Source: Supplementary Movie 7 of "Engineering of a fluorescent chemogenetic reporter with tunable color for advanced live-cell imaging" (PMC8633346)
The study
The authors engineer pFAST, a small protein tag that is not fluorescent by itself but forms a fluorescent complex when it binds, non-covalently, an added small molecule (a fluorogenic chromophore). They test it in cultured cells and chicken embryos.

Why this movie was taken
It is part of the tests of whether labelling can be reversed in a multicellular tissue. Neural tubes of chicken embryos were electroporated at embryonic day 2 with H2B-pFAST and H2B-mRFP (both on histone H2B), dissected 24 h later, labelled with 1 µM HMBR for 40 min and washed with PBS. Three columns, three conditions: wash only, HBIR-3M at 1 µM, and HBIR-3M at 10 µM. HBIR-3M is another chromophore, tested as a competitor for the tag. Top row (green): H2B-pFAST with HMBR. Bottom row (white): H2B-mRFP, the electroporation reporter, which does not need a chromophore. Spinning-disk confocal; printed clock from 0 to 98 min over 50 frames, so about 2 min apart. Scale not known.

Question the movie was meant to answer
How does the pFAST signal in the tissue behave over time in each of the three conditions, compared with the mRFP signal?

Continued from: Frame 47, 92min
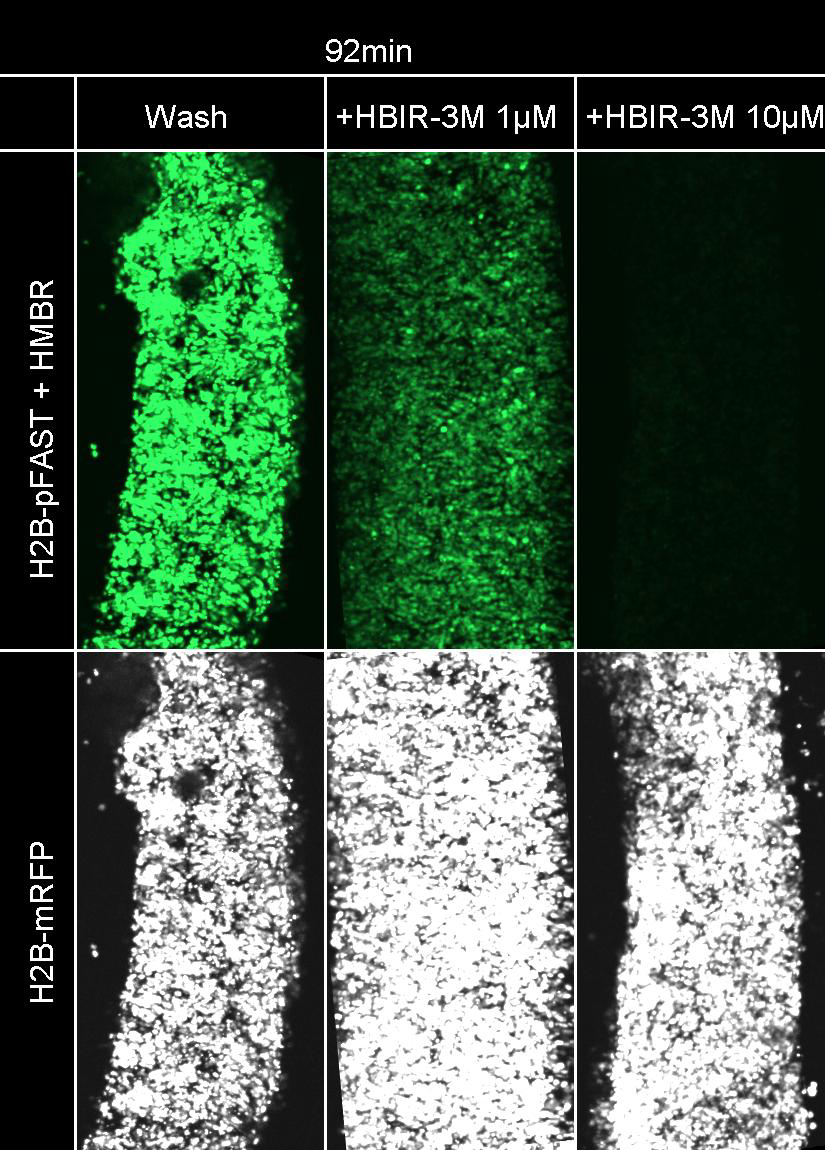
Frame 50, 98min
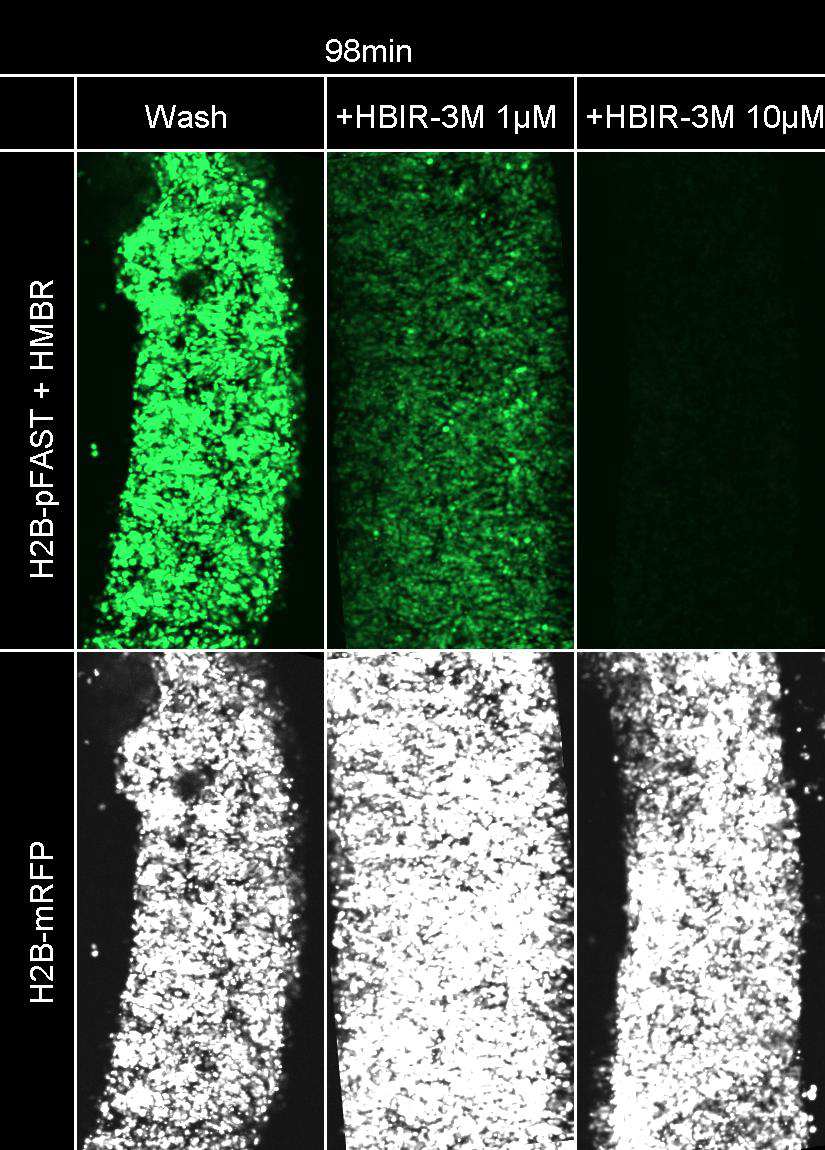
At 1 µM, HBIR-3M is still displacing HMBR: over these 6 min pFAST nuclei across core and flanks lose almost a tenth of their remaining signal, close to the earlier proportional rate, and the same scattered nuclei remain brightest. About a third of the starting signal is left and no plateau has appeared when the movie ends, so exchange is incomplete, and whether this dose would empty the tag or settle at partial occupancy stays open. At 10 µM pFAST is at about 2% of its start. mRFP persists in all three explants, so the labelled nuclei are still present while their tag has lost dye to a degree set by competitor dose.

Washed tissue still looks loaded, its mean signal within about 1% of the start, and the clearest isolated cells or fragments beside it also keep theirs. Recapture by neighbouring tags deep in tissue cannot readily explain retention there. Tight binding probably does much of the work: with an affinity near 3 nM for HMBR [PMC13624302], pFAST could stay loaded on small amounts of dye held inside cells or left in the medium. Labelling is thus reversible in this tissue, but over this period visible reversal required a competitor, though saturation could hide slow loss in the brightest nuclei.

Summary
Neural tube cells carry two histone tags. H2B-mRFP marks expressing nuclei by itself, while H2B-pFAST shines only where HMBR occupies its pocket. HMBR binds reversibly, so HBIR-3M, a non-fluorescent ligand [PMC12831133], can fill vacated pockets, and HMBR then escapes. At 0 min pFAST was well loaded in all three explants. With 10 µM HBIR-3M, loading held for about 6 min, then fell first in isolated cells and flanks and next in the core, which was half emptied by 18–20 min; about a fifth of the signal remained at 22 min and about a twentieth at 50 min. With 1 µM, loss began along one flank at about 16–20 min, reached the core at 32–34 min and halved it by about 80 min. From about 64 min the whole tissue declined together, and about a third of the signal remained at 98 min. Washed tissue stayed brightly labelled. Since mRFP persisted in every explant, the tag lost dye while labelled nuclei remained.

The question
After washing alone, pFAST stays bright from 0 to 98 min, with mean signal within about 1%. With 1 µM HBIR-3M it is slightly reduced along one flank at 22 min, clearly so at 50 min, at about two-fifths overall at 78 min, and incompletely lost and still falling at 98 min. With 10 µM it is mostly gone by 22 min and near background from 50 min. mRFP shows no comparable loss. The movie clearly answers that labelling can be reversed in tissue, faster and further with more competitor. It answers only partly how fast dye leaves: saturation hides early losses in the brightest nuclei, the 1 µM endpoint is not reached, and each condition shows one explant.

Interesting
First, loss runs outside-in at both doses. Its start on the leading flank is about twofold later at 1 µM, but half-loss in the core is about fourfold later. HeLa cells in this study darken within seconds of 10 µM HBIR-3M arriving, so delivery, not unbinding, probably limits the tissue. Abundant outer tags may bind and delay the competitor; I am moderately sure, because simple competition with retained HMBR could also slow the lower dose. Vary tag expression, image unsaturated, and compare penetration with a reaction–diffusion model.

Second, isolated cells or fragments separate delivery from tissue effects. Those beside the 10 µM explant share the lag of about 6–8 min and then darken by 14 min, so the lag probably arises in the medium. The clearest ones beside washed tissue keep their signal, which deep recapture cannot readily explain; tight binding, near 3 nM [PMC13624302], to residual HMBR probably does. Confidence is moderate, as few such cells are visible. Continuous perfusion and dye measurement in the medium would test it.

Third, as saturation lifts at 1 µM, neighbouring nuclei differ, and most of the brightest keep their rank. This could reflect tag dose, depth or local dye access; confidence in any one cause is low. Compare per-nucleus pFAST/mRFP ratios, unsaturated and in three dimensions.

